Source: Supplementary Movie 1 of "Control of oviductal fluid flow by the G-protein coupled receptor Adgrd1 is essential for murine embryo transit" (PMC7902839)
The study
The authors use female mice lacking the adhesion G-protein coupled receptor Adgrd1 and examine the cilia, muscle and fluid of the oviduct, to test what this receptor does in the passage of eggs and embryos.

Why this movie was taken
It is part of the examination of ciliary function. The ampulla of an Adgrd1-/- oviduct was cut open lengthwise and laid in PBS on a microscope glass, so that the folds of its inner lining, which carries ciliated and secretory cells, are exposed. Microparticles 15 µm across were gently added to the tissue; they are the small round beads. Single panel, greyscale, no fluorescent marker; no control tissue is shown. The methods give 8.5 frames per second for acquisition. There is no printed clock or scale bar, but bead diameter gives a rough scale. The frames do not mark which side faces the ovary or the uterus.

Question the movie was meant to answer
What do the beads do on the lining of the mutant ampulla, and what does this say about its cilia?

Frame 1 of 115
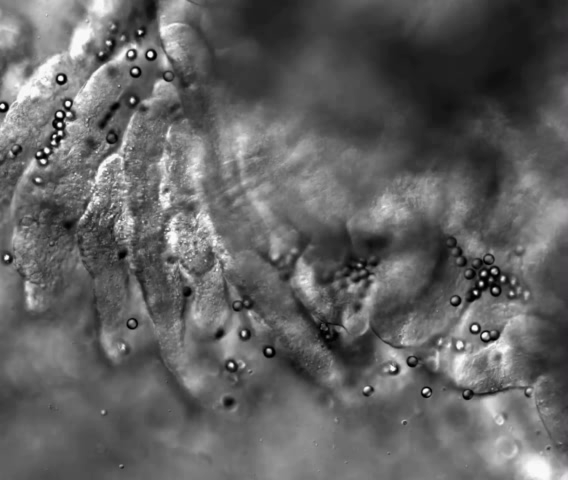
The ampulla's lining has been laid open, so its tall mucosal folds fan out side by side, separated by narrow grooves. Each fold is a sheet of epithelium over a thin connective-tissue core. Its ciliated cells beat in coordination, and its secretory cells supply the fluid and glycoproteins the cilia work in. Ciliary sweep in the ampulla is known to run toward the uterus, and in live mice it carries cumulus-enclosed eggs through the upper ampulla even though fluid there flows the other way; muscle contraction mainly keeps the lumen in a state where eggs touch the cilia [PMC13128679]. Cutting the tube open removes the closed lumen and its pressure-driven flow, so sustained, directed bead travel along the folds would mainly report ciliary work in tissue lacking Adgrd1. Drift in the PBS or muscle twitches could also shift beads, but would tend to carry neighbouring beads or whole folds together.

At the start, the folds keep distinct ridges and a finely granular surface, so the epithelium looks grossly intact; individual cilia are not resolved. The 15 µm beads, each probably spanning several epithelial cells, lie singly on the folds, in a file along one groove, and in clusters where folds meet. Such gathering could reflect earlier ciliary transport or simply settling into low ground. A single frame cannot show whether the cilia are beating.

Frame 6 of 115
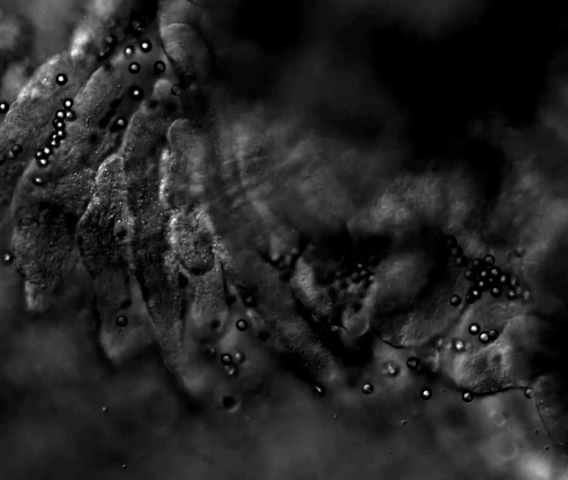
Some beads on the central folds have changed position while the tissue stayed put, which fits local ciliary transport but doesn't yet prove it. Several lie about a bead diameter or slightly more from their earlier places, mostly shifted along the folds toward the end where these converge. The folds barely moved and fine particles in the PBS beyond them hardly shifted, so muscle twitching or bulk drift is a poor explanation.

The whole displacement comes in one step, together with an abrupt brightness drop, and the beads then hold still for about half a second. That probably reflects a gap or restart in the recording, so I would not calculate a speed, and identical beads make some pairings uncertain.

The file in the groove and the large cluster among the folds on the other side kept their arrangement. These beads are probably wedged, stuck to mucus or resting where ciliary drive is weak, so their immobility need not mean that the Adgrd1-deficient cilia have failed.

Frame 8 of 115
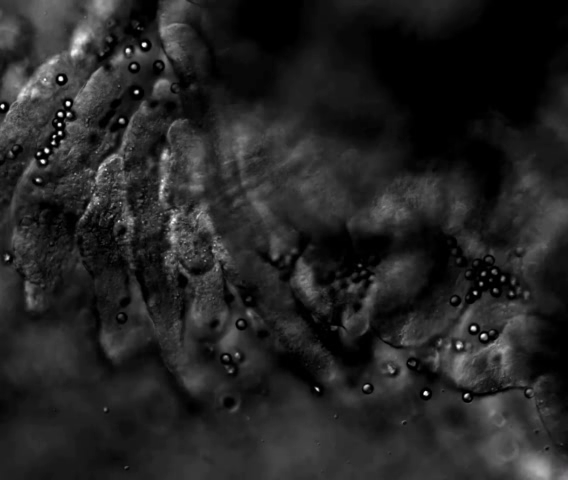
Loose beads on the lining are still creeping along the folds, as they would if cilia beneath them were working, but the steps are now small. A bead near the free end of one fold, its out-of-focus neighbour and several beads near where the folds converge have each moved a fraction of a bead diameter, a few micrometres, mostly toward that convergence. The folds stay in place, so a muscle twitch is unlikely. Fine particles in the PBS shift slightly a different way, away from the folds, so a uniform drift does not explain the bead motion either; local currents, perhaps partly cilia-driven, remain possible.

Tissue and beads are unchanged at first and then step together, so the half-second of stillness I noted earlier was probably repeated frames rather than beads pausing, and I still would not calculate a speed.

The groove file and the large cluster hold their arrangement, still consistent with wedging or sticking.

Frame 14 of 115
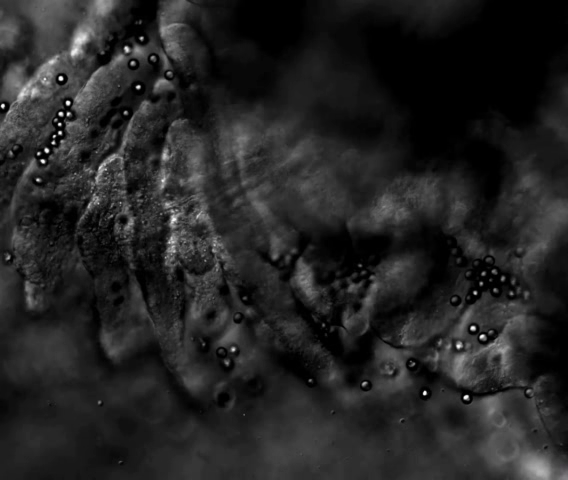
Loose beads are moving over the Adgrd1-deficient lining again, and their paths now follow the folds more clearly. Near the convergence, most move a fraction of a bead diameter and one moves slightly more than a diameter. One bead on a central fold heads along its slope, at an angle to the path of beads near the free ends. Varied headings and distances over folds that stay in place suggest local ciliary drive rather than muscle carrying the tissue.

Near the free ends, however, fine particles in the PBS now move toward the folds, roughly matching the neighbouring beads, and both shift less on the other side of the tissue. My earlier contrast between beads and PBS therefore no longer excludes drift here: these beads may be riding a current, possibly drawn in by cilia.

Altered contrast along the central fold's edge could reflect ciliary activity or slight tilting. The groove file and large cluster still hold. Movement again comes as one step after repeated frames, so speed remains uncertain.

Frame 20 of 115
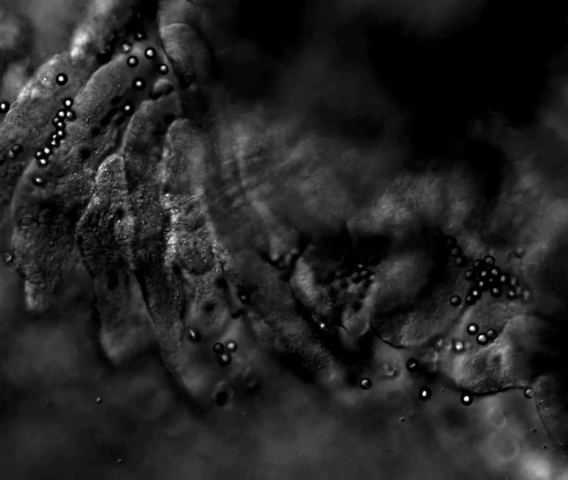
Cilia on the Adgrd1-deficient lining are probably still driving transport in a consistent direction. From the free ends to the convergence, most loose beads on these folds again advance toward the convergence while the folds stay in place. Near the free ends, three beads shift together by about half a diameter and keep their spacing, as if sharing one current or lightly stuck together, yet a nearby bead goes roughly a diameter. Near the convergence, the steps range from a fraction to most of a diameter.

Fine particles in the PBS by the free ends also move toward the folds, but mostly less than these beads. That gradient is what flow generated at the epithelial surface would produce, and it weakens the uniform-drift explanation I left open, although particles slowed near the glass could look similar.

On the other side of the tissue, the large cluster and its neighbours barely move, and the groove file also holds, so transport is uneven. The change is again a single step after repeated frames.

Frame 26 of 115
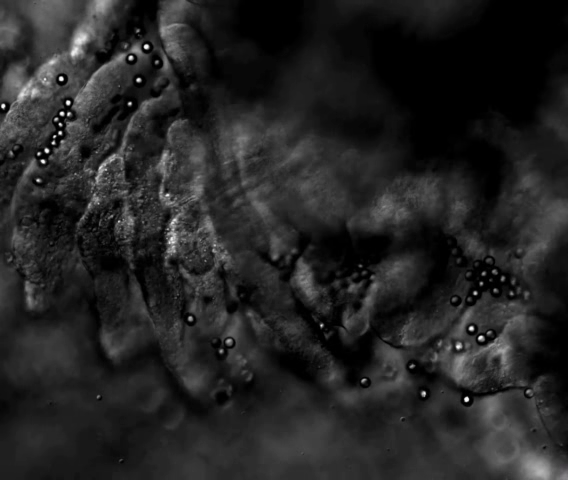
Cilia on these Adgrd1-deficient folds are probably still carrying material along the lining, and the case against simple drift is now stronger. Near the free ends, one bead climbs more than a diameter toward the convergence while fine particles in the PBS just beyond the folds barely shift, although particles resting on the glass would lag too.

The nearby trio advances only about half a diameter and closes up slightly, two of its beads losing focus. They are therefore not rigidly stuck together, and probably ride at different heights over the surface. Beads near the convergence move from a quarter to most of a diameter the same way, so the heading has held over repeated steps.

One central fold has changed its outline, with a sharper notch between two lobes. Local tissue flexing or a focus change could explain this, but the rest of the lining holds still, so muscle is not carrying the beads.

The groove file and large cluster remain parked. Movement again comes as one step.

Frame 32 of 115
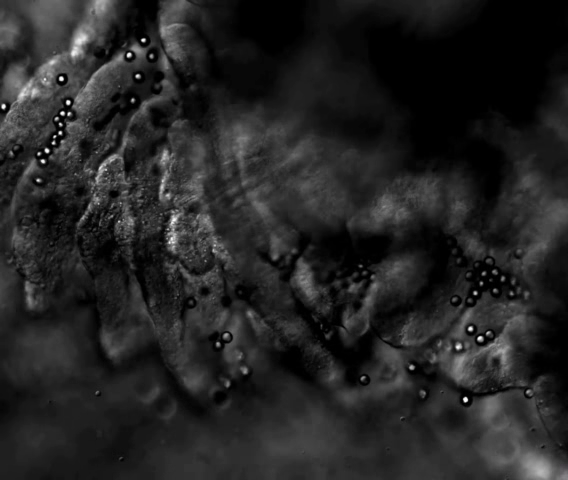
The Adgrd1-deficient lining is probably still moving material in its established direction, with cilia the likeliest motor. The bead low on a central fold, near the free ends, advances nearly one and a half diameters toward the convergence, while the nearby trio moves about half to three-quarters. Beads at the convergence shift from about a quarter to most of a diameter the same way. Fine particles in the PBS move less and unevenly, so a uniform current still fits poorly.

Dark, blurred spots over the central folds are travelling too. One has been present from the start and has climbed its fold step by step, and it now advances about another diameter. These spots are therefore probably out-of-focus beads carried by flow at another height rather than beads simply settling. Their shading also alters contrast along the folds; such beads could have contributed to the outline changes I attributed to possible flexing or tilt.

The groove file and large cluster remain parked. Movement again arrives as one step, so speed stays unknown.

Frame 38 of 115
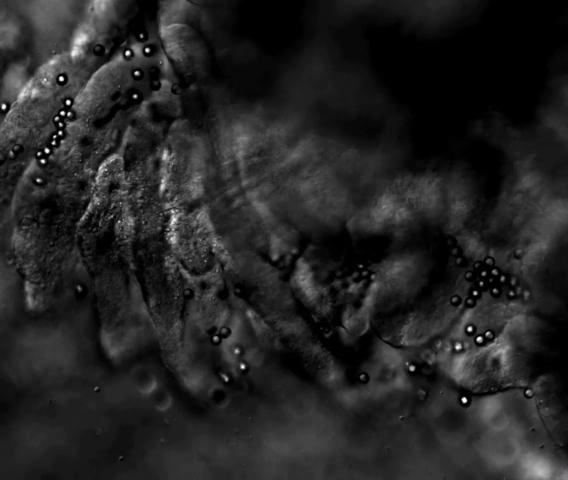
Transport over the Adgrd1-deficient folds keeps its heading for another step, as expected if a coordinated ciliary beat persists. The low bead on a central fold advances most of a bead diameter toward the convergence, less than last time. The trio moves about half a diameter, and beads at the convergence a quarter to a little over half. Fine particles in the PBS mostly shift little.

At least one blurred spot on a central fold also climbs the slope by more than half a diameter, suggesting that some out-of-focus beads share this flow and are not simply settling. Newly distinct beads near the convergence and beside a free end could have been carried in or come into focus.

One central fold loses its smooth outline while its neighbours stay in place. Shading from passing beads or slight local flexing could explain this, but the tissue is not carrying the beads. The groove file and large cluster remain parked, and the movement is again one step.

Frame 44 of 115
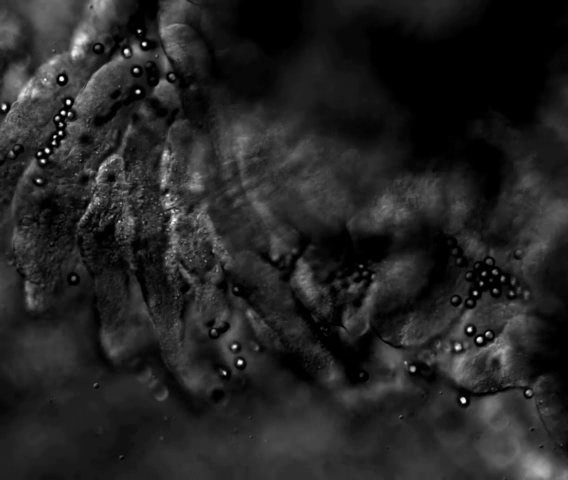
The Adgrd1-deficient lining still carries loose material toward the convergence, most simply because its cilia keep beating in a common direction. At the convergence, one bead at a fold edge advances just over a diameter while its neighbours move from under a quarter to about half a diameter. Beside another fold's free end, a bead comes into focus and climbs about a diameter. The trio moves roughly half a diameter and tightens again, as loose beads in uneven flow would.

Just beyond the free ends, blurred beads also shift toward the folds, whereas sharp fine particles further out move little. Fluid is therefore probably being drawn toward the tissue, although particles near the glass would lag even in a general drift.

A central fold loses the crisp border of its lower lobe as a dark, blurred bead climbing that lobe reaches the edge, so shading by the bead is the likeliest cause. Another fold changes shape nearer the convergence, also beside blurred beads. The low bead I followed probably advances about half a diameter and turns into one of these dark, blurred bodies as it changes height. The groove file and large cluster stay parked, and movement is again one step.

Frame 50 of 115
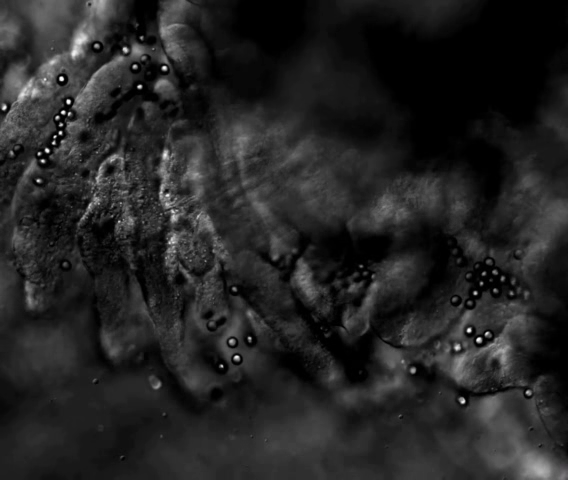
Cilia on these Adgrd1-deficient folds are probably still drawing fluid and beads over the lining. Beside the outermost fold, the bead that had just come into focus climbs more than a diameter. The trio, now riding up the lower slope of a central fold, moves about two-thirds of a diameter, and three looser beads following it from the free ends move about half. A bead at a fold edge near the convergence advances almost a diameter, but most neighbours move half or less.

Many of these paths are nearly parallel, even across different folds, and the outermost bead veers slightly away from the convergence. My "toward the convergence" is therefore only approximate: beads may share a broad surface current as well as the polarity of the cilia beneath them. A blurred body just beyond the free ends moves in at the same angle, while most sharp particles further out shift less, which still fits flow arising near the tissue.

Central folds change shading again without moving as a whole. The groove file and large cluster stay parked, and movement remains a single step.

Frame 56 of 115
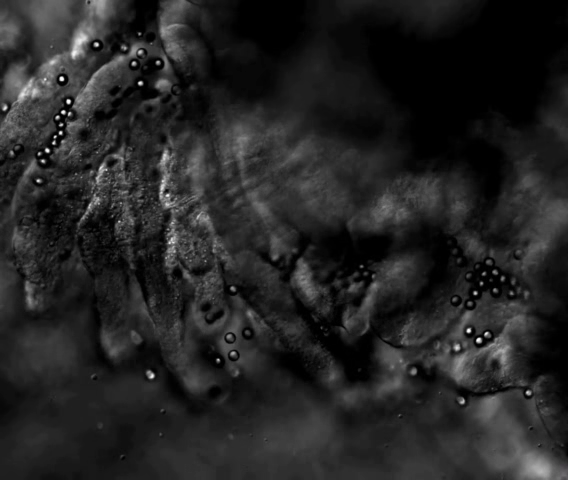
Flow near the Adgrd1-deficient lining still draws material onto the folds, probably because the cilia keep beating together. Fine particles just outside the free ends shift about a third of a bead diameter toward the tissue, while those farther out scarcely move. This gradient strengthens the case for flow generated at the tissue, although particles touching the glass would also lag.

The trio I have followed from the free ends is now a compact group on a central fold. It climbs by about two-thirds of a diameter without rearranging, and its last bright bead loses its bright centre, probably as it changes height. The three looser beads following behind advance about half a diameter, one of them slightly farther. On the outermost fold, the bead I followed probably moves about a diameter and darkens. Near the convergence, a bead at a fold edge advances almost as far, while its neighbours lag. Two blurred bodies appear among the free ends, probably newly carried in, though their earlier positions are uncertain.

The folds, groove file and large cluster hold still. Without control tissue, persistent transport cannot show that its speed is normal.

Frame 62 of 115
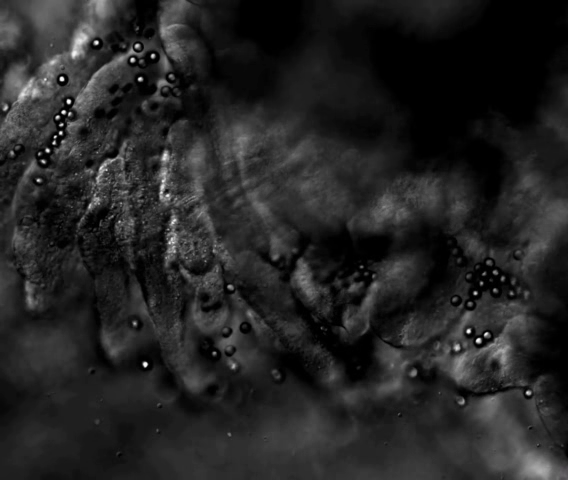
The folds near the free ends still draw fluid and beads toward themselves, most simply because Adgrd1-deficient cilia keep beating with a shared heading. Between two free ends, one blurred body resolves into a bead and moves just over a diameter; its brighter neighbour advances about one. Near the convergence, a bead at a fold edge probably goes about a diameter, while others move from a tenth to three-quarters.

The compact group climbs its central fold by about three-quarters of a diameter. The following three beads move about half, and two of them darken as they leave focus, but fine particles just beyond the folds shift nearly as much, and those farther out about a third. Both kinds of particle move clearly more than in the steps just before, while the folds stay put, so a brief current in the bath probably adds to the steady inflow. The following beads may thus partly ride that current. Particles beside the far folds barely move, so the current is regional.

A central fold regains the crisp border of its lower lobe now that the dark, blurred beads have moved off it, so that change was passing shade, not damage. The groove file and large cluster stay parked.

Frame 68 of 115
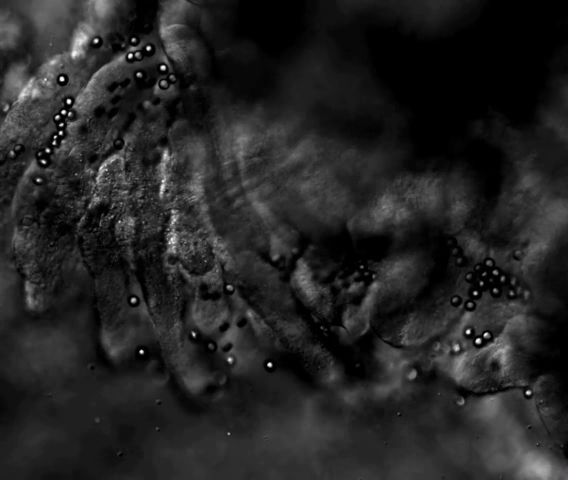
The Adgrd1-deficient cilia are probably still driving a current along the folds, and the fastest bead so far shows it well. Between two free ends, the bead that recently came into focus travels about two diameters up the gap, while its brighter neighbour goes just over one. Another bead further along the free ends sharpens and advances about as far.

The three beads following the compact group move a third to two-thirds of a diameter and darken. Beads in the same neighbourhood therefore differ several-fold, perhaps with their height above the beating cilia or with local ciliation. The compact group on the central fold advances roughly a diameter.

Fine particles just outside the folds shift about a third of a diameter and distant ones hardly at all, so the extra bath movement of the last step has passed and the gradient is clear again, supporting suction by the tissue. Near the convergence, beads step from a fraction to about one diameter.

A bead beside the central folds, which had crept nearly two diameters along its groove since the early steps, now all but stops, perhaps caught in adhesive secretion or wedged. The groove file and large cluster stay parked, so transport remains patchy.

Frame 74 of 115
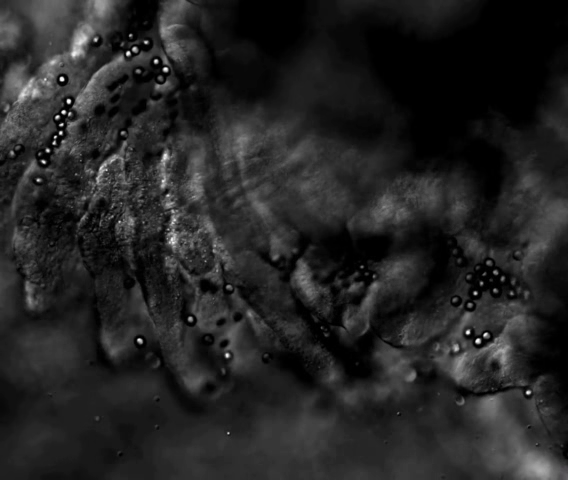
Cilia on the Adgrd1-deficient folds are probably still driving the current, and its local heading now seems to bend with the lining. On the upper slope of a central fold, the bead that began as a blurred spot low on that fold advances about a diameter toward the convergence, angled across the nearly parallel paths of beads by the free ends and across its own earlier heading. One uniform PBS drift would not split headings like this; differing ciliary polarity or flow steered around the ridges could.

Between two free ends, the fast bead climbs about one and a half diameters, slightly less than before, and darkens as it changes height. Its brighter neighbour goes about one, and a bead further along nearly one and a half. The three beads following the compact group cover a third to two-thirds. Fine particles just outside move about a quarter diameter, distant ones almost none.

Patchy shading shifts across a central fold, probably from blurred beads overhead, since its edges hold. The bead beside the central folds, groove file and large cluster remain parked.

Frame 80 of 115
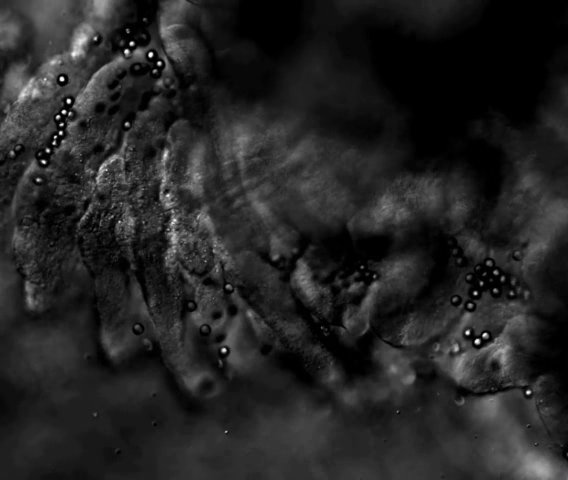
Cilia on the Adgrd1-deficient folds are probably still sustaining the current, and its heading still differs from place to place. On the upper slope of a central fold, one bead advances most of a diameter at an angle to the nearly parallel paths near the free ends. This supports local polarity or flow steered by the ridges over one uniform drift.

Near the free ends, two beads climb about a diameter, a blurred body between two of these ends moves in by about one and a half, and the three beads following the compact group go two-thirds to nearly one. Fine particles just outside shift from a third to half a diameter, and more distant ones less, as expected if the tissue draws fluid in. Three beads at the convergence move over half a diameter together, keeping their spacing.

The fold tip near the convergence gains a crisp rounded border as nearby blurred beads shift, so passing beads may explain such outline changes, though flexing remains possible. The dark fast bead is no longer clearly traceable, and the compact group is only a dark smear near its lobe's upper border. The bead beside the central folds, groove file and large cluster stay parked.

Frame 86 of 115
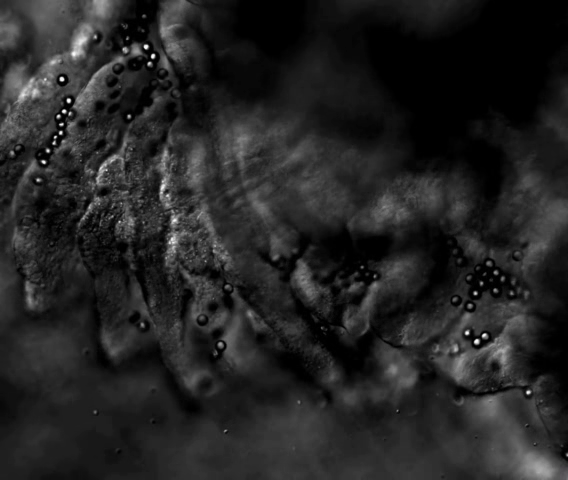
Cilia on the Adgrd1-deficient folds are probably still driving the same current. Three beads at the convergence advance most of a diameter together and keep their spacing, as they did last time, so they are either in contact or share one stream. The bead on the nearby upper slope climbs about two-thirds of a diameter, its heading tilted roughly 45° from theirs. That persistent split again favours local ciliary polarity or flow steered by the ridges over one uniform drift.

Near the free ends, most beads climb from half to just over one diameter, and some darken as they change height. The body that was blurred between two free ends sharpens into a bright bead and climbs nearly two, gaining on the dark bead ahead of it.

In the PBS, some particles shift about a third of a diameter toward the folds, while sharper ones at a similar distance barely move. Height above the glass may therefore explain part of the gradient I credited to suction by the tissue.

The fold tip's crisp border softens again, so that change was reversible. The groove file, large cluster and bead beside the central folds stay parked.

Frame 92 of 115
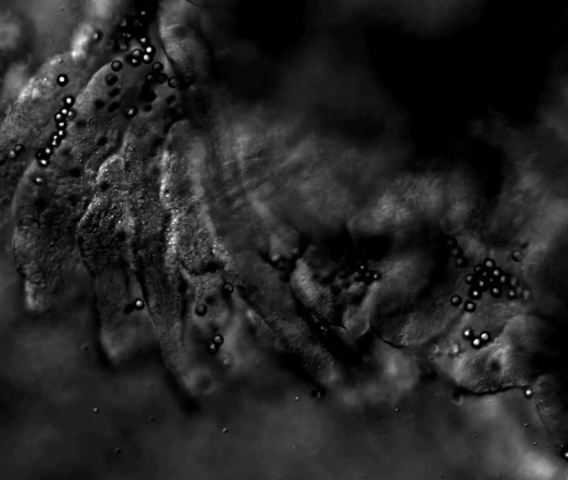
Cilia on the Adgrd1-deficient folds are probably still driving the current, and two beads between neighbouring free ends show how uneven it is over a very short distance. The brighter bead climbs about two diameters while its dark companion covers roughly one, so the brighter one draws level with it. A drift of the whole bath would not separate such close neighbours; a steep flow gradient above the cilia, with the beads at different heights, would.

Nearby, the bead deeper among the free ends moves about one diameter, while a pair further out moves about half. At the convergence, three bright beads again advance roughly two-thirds of a diameter together, and a bead at the fold edge goes about one. Fine particles in the PBS shift a third of a diameter or less.

The fold tip regains its crisp rounded border as dark, blurred beads beside it move on, which further favours passing beads over flexing. The groove file, large cluster and bead beside the central folds stay parked.

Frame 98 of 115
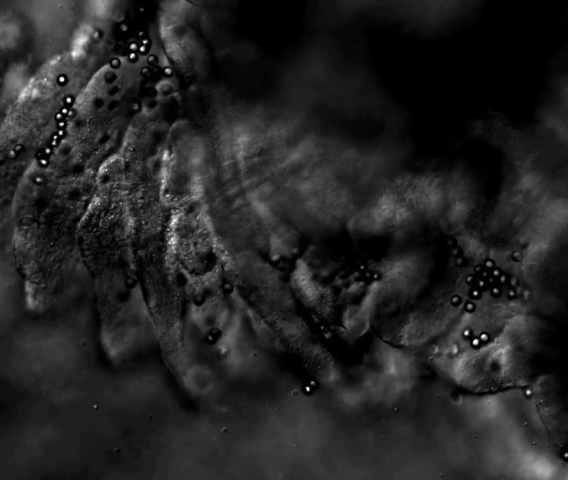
Cilia on the Adgrd1-deficient folds are probably still driving an uneven current over the lining. Between two free ends, the bright bead that had drawn level with its dark companion now seems to pass it, climbing about two diameters to the companion's one. It darkens on the way, so it is changing height, and this makes the pairing less certain. Nearby beads advance just under one diameter.

Just outside another free end, a blurred body sharpens into two bright beads and moves most of a diameter inward. The nearest fine particle shifts about half a diameter and more distant ones hardly at all, as expected if fluid is drawn toward the tissue.

At the convergence, bright beads again advance about two-thirds of a diameter together, while one on the upper slope moves across their heading, so the split in direction persists.

A central fold's lower border becomes rounder beside dark, blurred bodies, probably passing beads. The groove file, large cluster and bead beside the central folds stay parked.

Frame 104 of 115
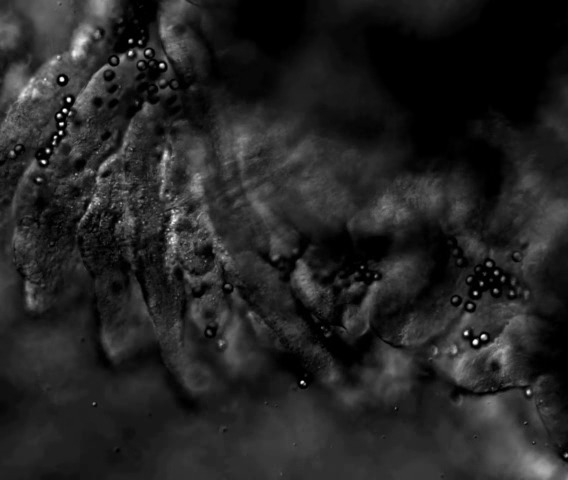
Cilia on the Adgrd1-deficient folds are probably still driving the current, and the convergence now shows how sharply its strength varies over neighbouring surfaces. Bright-centred beads there advance about two-thirds of a diameter, keeping roughly the same spacing, while a group of dark, blurred beads on the adjoining fold moves only about a quarter. The two groups probably ride at different heights in the flow, though weaker ciliary drive or adhesion could also slow the dark ones.

The pair just outside a free end moves inward by about half a diameter, and one of its beads is no longer distinct. The two beads between neighbouring free ends, one overtaking the other last time, can't be followed: only a dark blur remains nearby. Fine particles in the PBS shift a quarter of a diameter or less.

A central fold loses its rounded lower border and crisp tip while its main edges hold, again suggesting passing beads. The groove file, large cluster and bead beside the central folds stay parked.

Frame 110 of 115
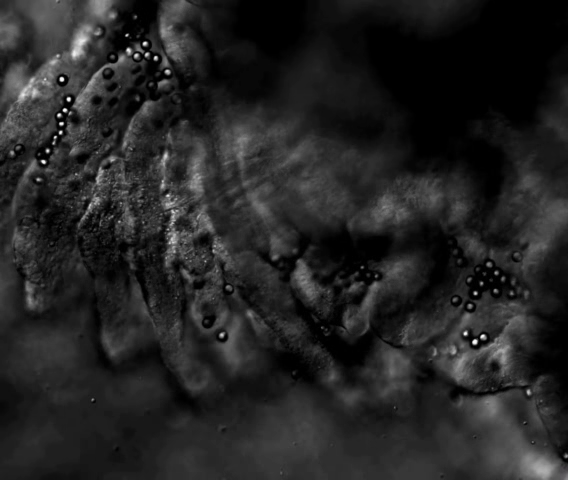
Cilia on the Adgrd1-deficient folds are probably still moving fluid and beads near the end of the recording, with no sign that the drive is fading. At the convergence, four bright beads advance nearly a diameter together, keeping much of their spacing, and another at the fold edge goes slightly further. Dark beads on the adjoining fold move a third of a diameter or less, so the contrast between these neighbouring surfaces persists.

Between the free ends, a dark bead climbs about a diameter while its blurred neighbour sharpens and follows almost as far. A bead just outside another free end probably moves inward by just over a diameter and darkens. Fine particles in the PBS shift less than half a diameter, mostly much less.

A central fold regains its rounded tip, again reversibly. The groove file, large cluster and bead beside the central folds stay parked.

Directed transport therefore does not appear to require Adgrd1, but without control tissue or an ovary–uterus marker, neither normal speed nor uterine direction can be shown here.

